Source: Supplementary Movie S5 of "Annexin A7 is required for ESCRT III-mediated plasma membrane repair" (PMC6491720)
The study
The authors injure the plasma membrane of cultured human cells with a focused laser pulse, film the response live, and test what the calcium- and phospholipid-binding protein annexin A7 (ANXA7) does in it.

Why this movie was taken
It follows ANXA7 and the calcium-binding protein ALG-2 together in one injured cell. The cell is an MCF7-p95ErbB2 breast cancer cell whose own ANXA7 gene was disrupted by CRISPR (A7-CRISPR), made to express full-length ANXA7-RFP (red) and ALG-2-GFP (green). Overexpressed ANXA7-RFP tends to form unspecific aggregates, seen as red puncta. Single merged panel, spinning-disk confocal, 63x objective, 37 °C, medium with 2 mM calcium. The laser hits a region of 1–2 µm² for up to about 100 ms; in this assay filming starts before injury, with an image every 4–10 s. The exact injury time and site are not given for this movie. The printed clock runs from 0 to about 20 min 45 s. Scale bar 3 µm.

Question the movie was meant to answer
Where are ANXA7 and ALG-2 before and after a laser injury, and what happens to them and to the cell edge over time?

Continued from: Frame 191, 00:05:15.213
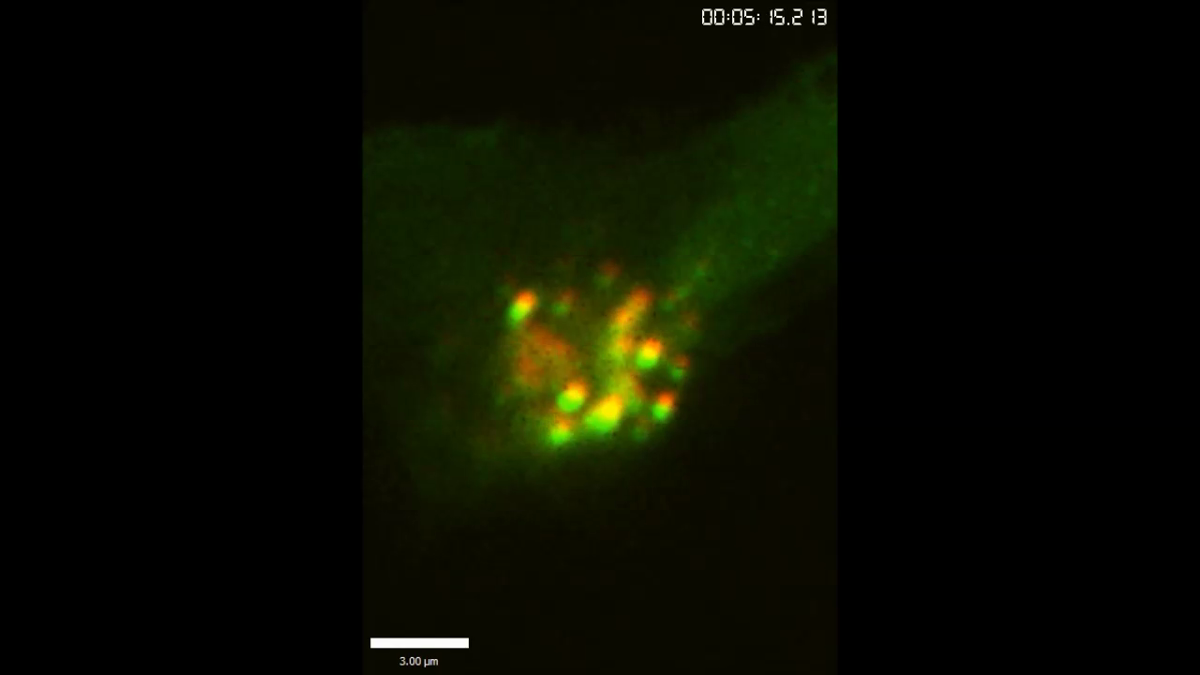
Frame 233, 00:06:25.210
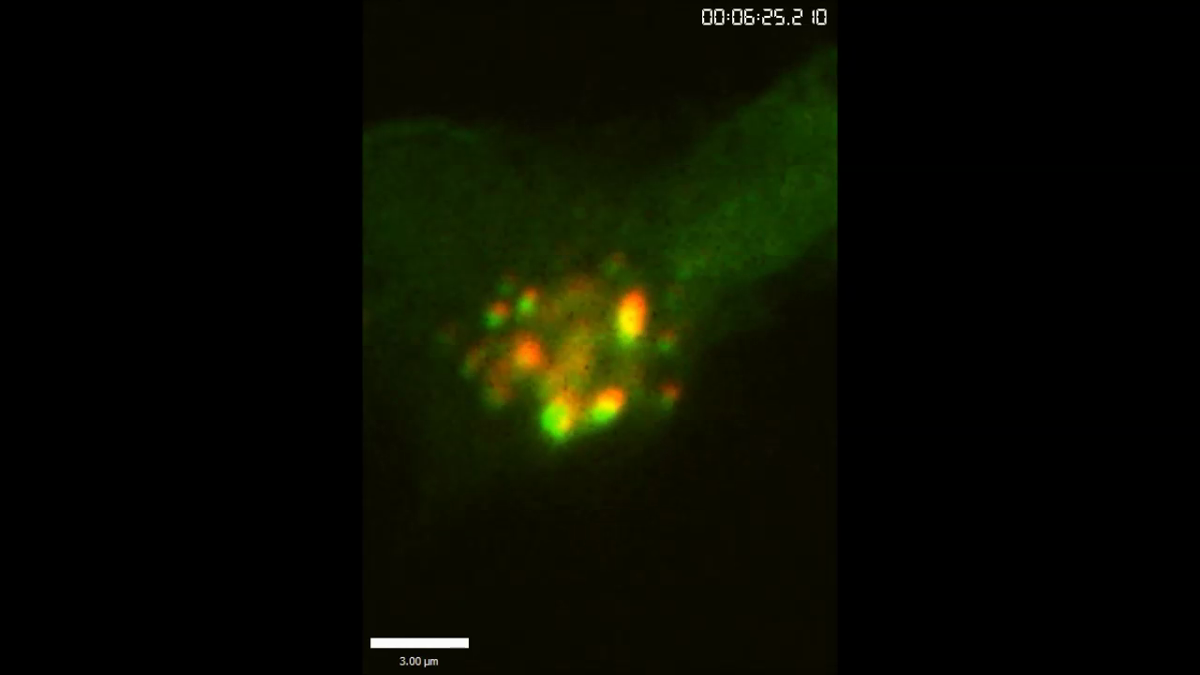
ANXA7 and ALG-2 are consolidating into fewer, rounder bodies around the suspected wound, while the larger cluster loosens. The chain of large aggregates shortens into one compact oval, about 1.5 µm long and strong in both proteins, mostly between 5:40 and 6:10. The body that had pinched inward drifts back to the margin and by 6:25 merges, or overlaps, with the ALG-2-rich body there, so its separation was not a lasting division. Such rounding and joining fits cohesive protein condensates or vesicles tethered by ANXA7.

The ANXA7-rich haze spreads away from the aggregates, then breaks up, leaving a bright focus poor in ALG-2. ANXA7 can therefore accumulate there without matching ALG-2. A dim mixture of both fills the middle.

Puncta on the aggregates' outer side fade, and cytosolic ALG-2 brightens late, especially in the arm. Falling calcium may be releasing ALG-2, but the arm also broadens by about 0.2 µm, so thickening or a focus shift could contribute. The rest of the outline does not broaden: the edge opposite the wound begins to cave inward beside the arm. I see no shedding.

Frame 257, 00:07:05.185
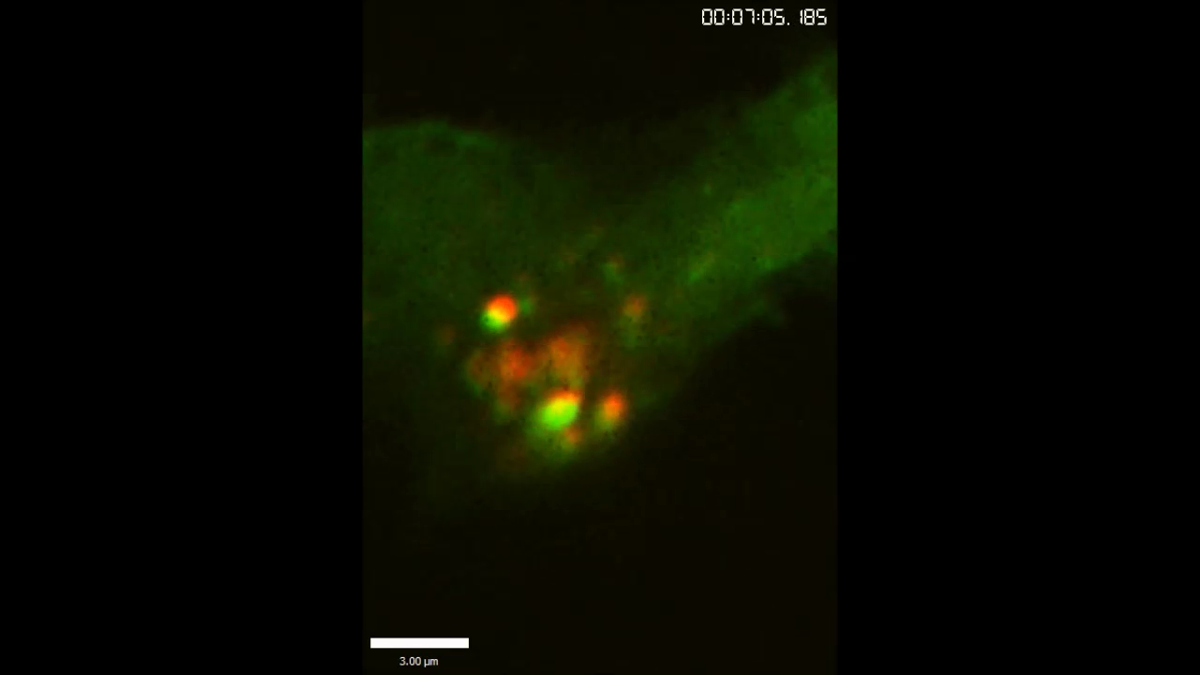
ANXA7 and ALG-2 are still being regrouped around the suspected wound, and the bodies there behave more like tethered units than freely fusing droplets. The two marginal bodies become bridged by 6:30 and press together by 6:45, then part at 6:50. The inner one emerges larger and richer in ANXA7, while the other dims, so some material may have passed across during contact.

The large oval aggregate shrinks abruptly by 6:40, losing ALG-2 more than ANXA7, and is faint by 7:00. A dense aggregate probably would not dissolve so fast, so it may have moved out of focus. Over the same 40 s a punctum on the opposite side of the cluster doubles in width, from about 0.5 to 1.1 µm, and gains both proteins. That fits tilting or rearrangement in depth, though transfer of protein between bodies would look similar. The consolidation I described earlier was therefore only partly lasting.

Between them, the mixed haze draws into a wedge and loses ALG-2 more than ANXA7, while cytosolic ALG-2 in the arm regains about nine-tenths of its level before injury. This favours ALG-2 release as calcium falls, though ALG-2 stays strong in the marginal body. I see no shedding.

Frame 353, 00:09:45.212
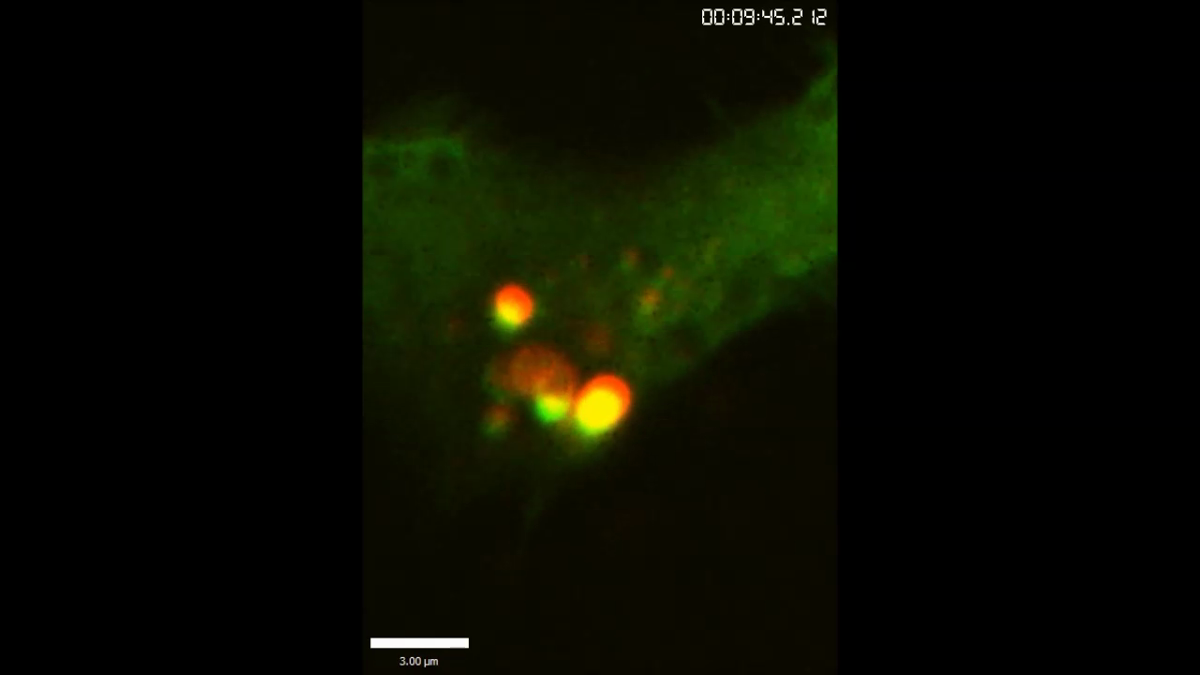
ANXA7 and ALG-2 are now coalescing at the suspected wound, so my view that these bodies behave more like tethered units than fusing droplets needs correcting. A small ANXA7-rich spot at the margin enlarges and gains ALG-2 by 8:00, touches its neighbour by 8:25, and by 8:50 the pair forms one oval, about 1.8 µm across and plumper by 9:45. Joining and then rounding suggests a cohesive, liquid-like condensate, or a compact cluster of vesicles, though rising into focus could add to the brightening. The ALG-2-rich body beside it shrinks but stays separate, so not everything in contact mixes. The punctum farther inside grows to about 1.4 µm by 7:40 with no visible partner and holds that size, so bodies can also enlarge without fusing, or simply enter focus.

The ANXA7-rich haze arches over a gap empty of both proteins around 7:40–8:15, then closes into a rounded, ALG-2-poor body about 2.5 µm wide, probably folded membrane or a looser ANXA7 assembly.

ALG-2 persists in the cytosol, so its strong retention in the merged body may reflect trapping or locally high calcium. The edge opposite the wound reaches its furthest retraction by about 8:20, 1–2 µm inside its earlier position, then starts to return, with faint fringes that resemble retraction fibres. Round voids without ALG-2, roughly 1 µm wide, appear in the arm and are probably vacuoles. I see no shedding.

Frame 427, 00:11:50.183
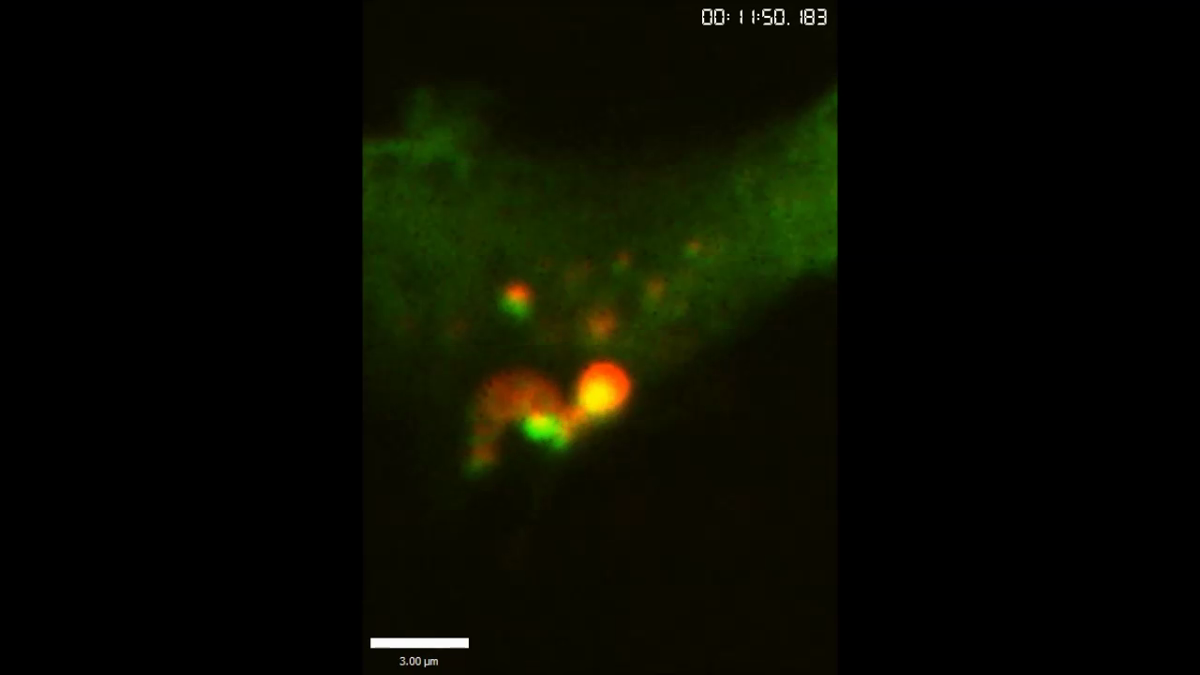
ANXA7 and ALG-2 are still being remodelled at the suspected wound. The merged body rounds from an oval into a sphere about 1.6 µm across and shifts slightly inward, which supports a cohesive, liquid-like assembly. Its ALG-2 falls by about a quarter, mostly after 11:05, so the ALG-2 is not firmly trapped as I suggested. Its ANXA7 outline does not shrink meanwhile, which suggests that ANXA7 stays, although ANXA7 is too bright in this display to exclude a parallel loss. Falling calcium could be releasing ALG-2.

The ANXA7-rich haze stretches into an arch and connects with the small neighbouring punctum by about 10:45–11:05. It curves around a bay with little cytosolic ALG-2, so ANXA7 may be lining membrane at an indented or thinned margin. The ALG-2-rich body persists beneath the arch and spreads along the edge, while a thin bridge richer in ANXA7 draws out toward the sphere after 11:30. This looks more like tethering under tension than mixing.

The large punctum farther inside shrinks from about 1.4 to 0.8 µm, while a second, blurred ANXA7 punctum emerges nearer the sphere, perhaps entering focus. At the opposite edge, an ALG-2-containing protrusion, probably a ruffle or bleb, extends by over 1 µm. I see no shedding.

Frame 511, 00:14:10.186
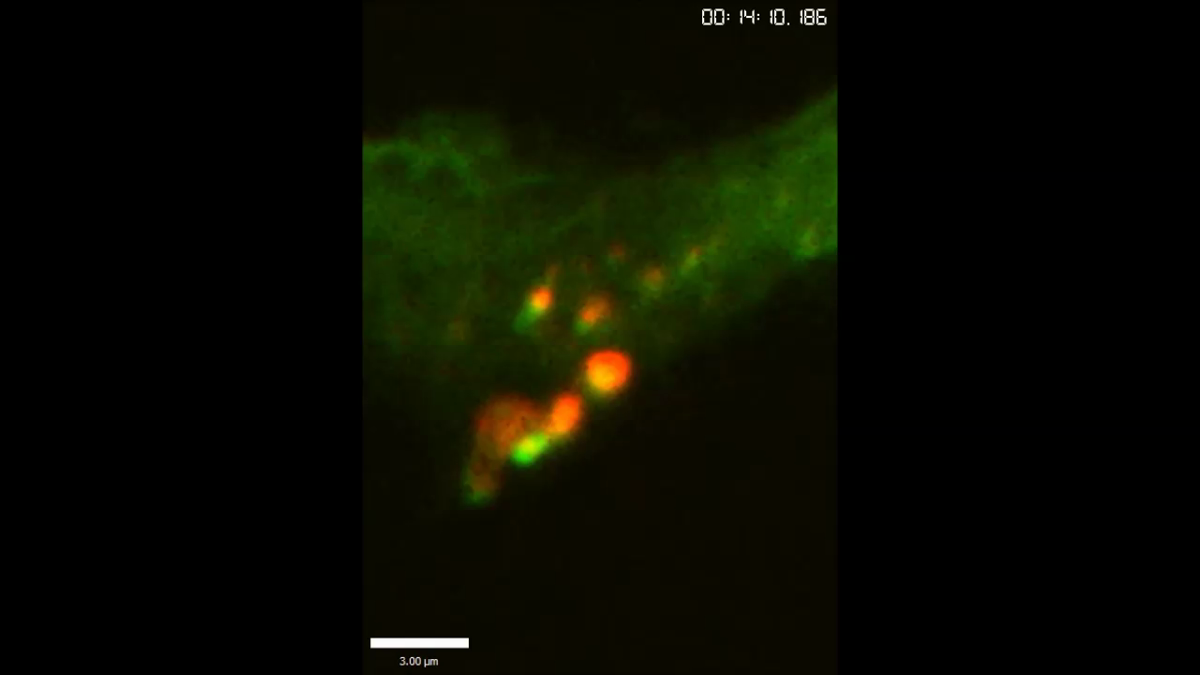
ANXA7 and ALG-2 are separating further at the suspected wound. The strand between the sphere and the ALG-2-rich body does not simply stretch as tension alone would predict. It thickens with ANXA7, gathers near the sphere by 13:20, and by 14:10 is a compact, ALG-2-poor body just over 1 µm long, with a dim gap toward the sphere. An ALG-2-rich lobe beside it brightens until about 13:00, then fades as this body forms. ALG-2 may be unbinding locally while ANXA7 stays cohesive or membrane-bound.

The sphere keeps losing ALG-2 and starts to narrow slightly. It moves inward by about half a micrometre while the ANXA7-rich arch shifts outward and its bay narrows, leaving the bodies strung along the margin, probably by cortical remodelling.

Of the two puncta farther inside, the blurred one nearer the sphere sharpens by 13:00, so it has probably come into focus. The other, which had shrunk, stays under 1 µm rather than regrowing, so its loss was not a brief focus drift. It draws out an ALG-2 tail longer than channel misalignment would explain. The opposite protrusion broadens and folds. I see no shedding.

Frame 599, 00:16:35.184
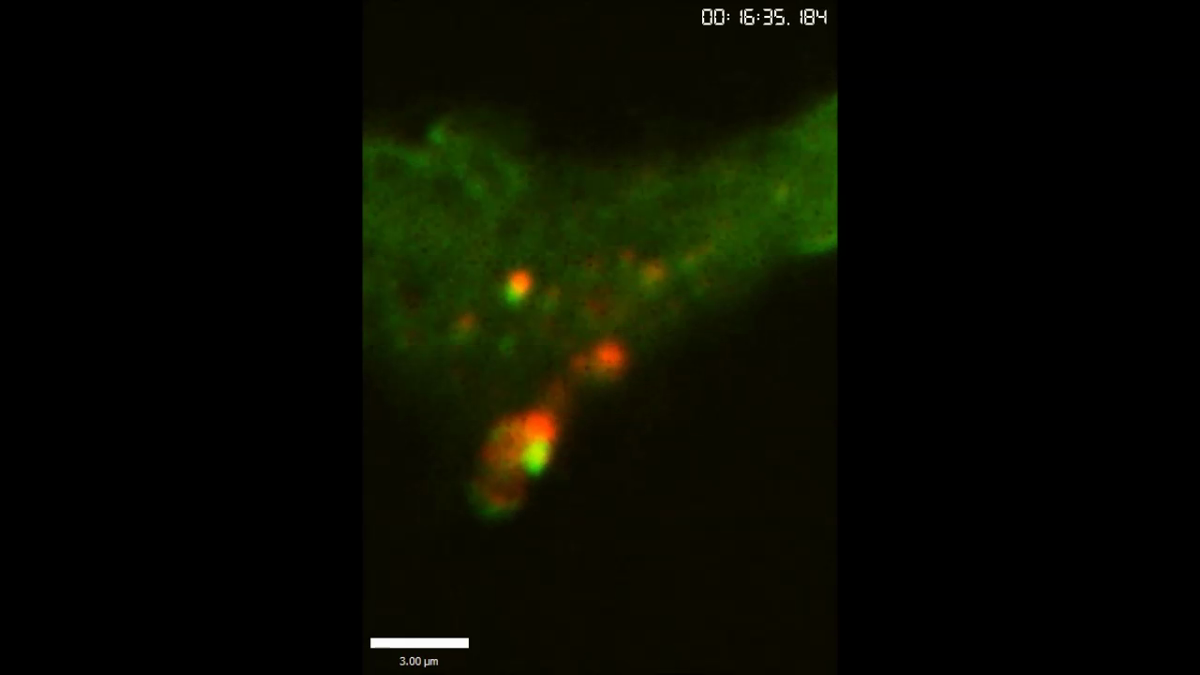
The ANXA7–ALG-2 cluster at the suspected wound is being drawn away from the rest of the cell, joined by a thinning ANXA7 link. The compact ANXA7 body stretches toward the sphere by 15:00, then its bright material shifts the other way. By 16:35 it caps the ALG-2-rich body, about 3 µm from the sphere's centre instead of under 2 µm, so tension, which I had played down, again looks important. The two stay distinct despite contact.

The arch folds into two rounded lobes, the outer one rimmed with ALG-2, probably gathered membrane. Little cytosolic ALG-2 surrounds the cluster, as expected if the margin has retracted or a membrane package is being excluded. A faint link remains, so this could be an early step toward shedding but is not release.

The sphere shrinks to about half its width and loses ANXA7 as well as ALG-2, so it is no longer a case of ALG-2 leaving alone; dispersal or loss of focus could do this. Cytosolic ALG-2 persists, so the cell has not obviously leaked. Farther inside, one punctum's ALG-2 tail comes away by about 14:50 and lingers as a faint spot without ANXA7, while the punctum moves away from the wound. Its neighbour fades, perhaps out of focus.

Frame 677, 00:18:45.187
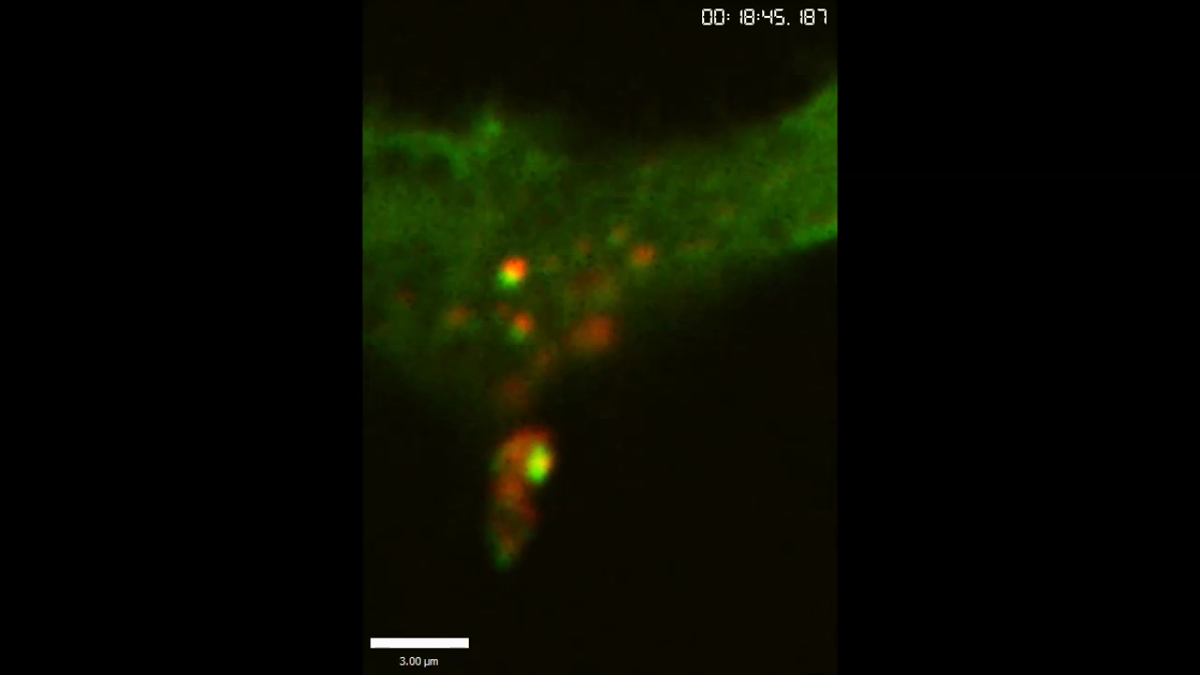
The ANXA7–ALG-2 cluster at the suspected wound is becoming a package held beyond the main margin, and its link to the cell is fading. The ANXA7 body capping it pulls back toward the cell by 17:20 and becomes a bead in the neck by 17:40, so its move into the cluster was not lasting. The bead then dims, and around 18:30 the neck signal drops more sharply, leaving only a faint link at 18:45. This could be neck thinning or scission, as expected if ESCRT-III were cutting there, but ANXA7 dispersal or focus loss would look similar. The cluster does not drift free: its outer end extends about 1.5 µm while the ALG-2-rich body moves far less, so I cannot call it shed.

At 17:30 a small particle carrying both proteins appears in the medium for a single image, about 5 µm from the package. It could be a vesicle shed from this cell, but I did not see it leave, so its origin is unknown.

The sphere flattens and dims, while a punctum carrying both proteins appears farther inside, probably entering focus. On the opposite edge, a thin-walled bleb inflates around 17:00–17:40 and retracts by 18:25, and cytosolic ALG-2 persists, suggesting a sealed cell with an active cortex.

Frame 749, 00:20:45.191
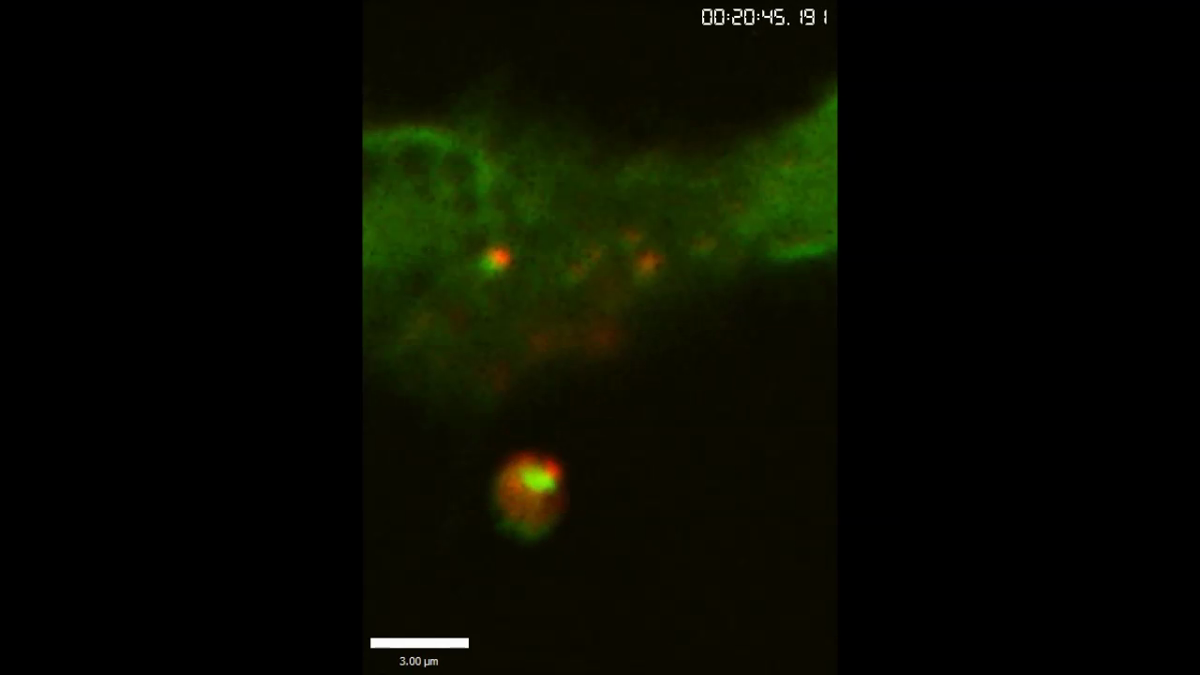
The ANXA7–ALG-2 package outside the margin rounds up just as its last visible link disappears. The faint neck signal keeps falling until about 19:20. From 19:25 the package's outer end pulls in by nearly 1 µm within 20 s, and further over the next 15 s, while the cell-facing end barely moves, leaving a body about 2.2 µm wide. An outer attachment letting go would explain why that end moves most, but the timing also fits a neck that has been cut and no longer stretches the package. Its compact ALG-2-rich part turns with it, and the whole body edges outward late. Excision by ESCRT-III remains plausible, but an out-of-focus tether is not excluded, and the package does not drift away.

The package keeps almost all of both proteins as it compacts, while the sphere fades to a haze. A leaky package exposed to medium calcium could hold them, though the nearby cell also dims and blurs, so focus or thinning contributes. Small particles appear in the medium for one image each around 19:05 and 19:25, and one beside the margin at 19:15; they may be shed vesicles, but their source is not seen. At the opposite edge ALG-2 outlines a rim above round voids roughly 1 µm wide, probably vacuoles, and persists in the cytosol, so the cell still appears sealed.

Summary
Membrane injury lets calcium enter, which should let ALG-2 bind its partners and ANXA7 bind acidic phospholipids. In other work, ALG-2 then brings in ALIX and ESCRT-III to pinch off damaged membrane. Here ALG-2 was diffuse until 5 s. By 10 s it had gathered on puncta across the cell, many carrying ANXA7, which probably reports a calcium wave. A patch near the thin margin, the probable wound, took up ALG-2 by 10 s and ANXA7 by about 15–20 s, and reached about 3 µm by 1:35–2:40. The total signal in the section rose about 1.8-fold for ALG-2 and 2.5-fold for ANXA7 within about 1:40, so protein came in from outside it. From 3:00 to 5:15 this material contracted, split and regrouped while distant puncta faded. Cytosolic ALG-2 in the far arm fell to about half by 3:00 and had nearly recovered by 7:05, as expected if calcium fell. The edge opposite the wound thinned and drew in by 1–2 µm until about 8:20, then partly returned. Between 8:00 and 11:50 two bodies joined and rounded into a sphere, which lost ALG-2 and later shrank. From 14:10 an ANXA7–ALG-2 cluster became separated from the main margin; its visible link faded between 18:25 and 19:20, and it rounded up from 19:25. The cell kept cytosolic ALG-2, so it probably resealed.

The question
The movie answers this partly. Before injury (0:00), both proteins are mostly diffuse, with a minority of ANXA7 in bright puncta. Afterwards both gather on puncta throughout the cell and then concentrate together near one margin (2:40), but their overlap is incomplete and changes (5:15, 11:50). The margin there remodels and retracts, leaving both proteins in a rounded body outside it (20:45). That fits shedding of damaged membrane, but the body does not drift away and a tether out of focus is possible. Small particles cross the medium briefly from 17:30 on, but none was seen leaving the cell. The wound site is inferred, there is no membrane, calcium or ESCRT-III marker, and overexpression, saturated display, channel offset and focus changes limit detail. Co-localization alone does not show that ANXA7 recruits ALG-2; ALG-2 was visible at the patch first.

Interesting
First, ALG-2 and ANXA7 uncouple. The sphere's ALG-2 falls from about 11:05 while its ANXA7 outline holds; by 16:35 it is losing both. The outer package keeps both. In a companion movie of the same experiment (Movie S4), a cluster of bodies also loses most of its ALG-2 within about half a minute while ANXA7 stays. Calcium may be falling inside the cell but staying high in a leaky package. I am moderately sure of the uncoupling and unsure of the cause. A calcium sensor, calcium chelation after injury and an ALG-2-binding mutant of ANXA7 would test it.

Second, two bodies join and round up between about 8:00 and 11:50, suggesting a liquid-like condensate or a tight vesicle cluster. Purified ANXA7 does form spherical condensates [PMC10634317]. I am moderately sure they merge, less sure of their nature, and overexpression may contribute. Photobleaching recovery, electron microscopy and endogenous tagging would distinguish these.

Third, the package's outer end pulls in within 20 s after 19:25, just after the last link signal fades, while the opposite edge forms and retracts a bleb around 17:00–18:25. A cut neck, adhesion release or cortical contraction may isolate damaged membrane, but this is speculative. Z-stacks with membrane, actin and CHMP4B markers, plus myosin or VPS4 inhibition, would separate retraction from ESCRT-III scission.

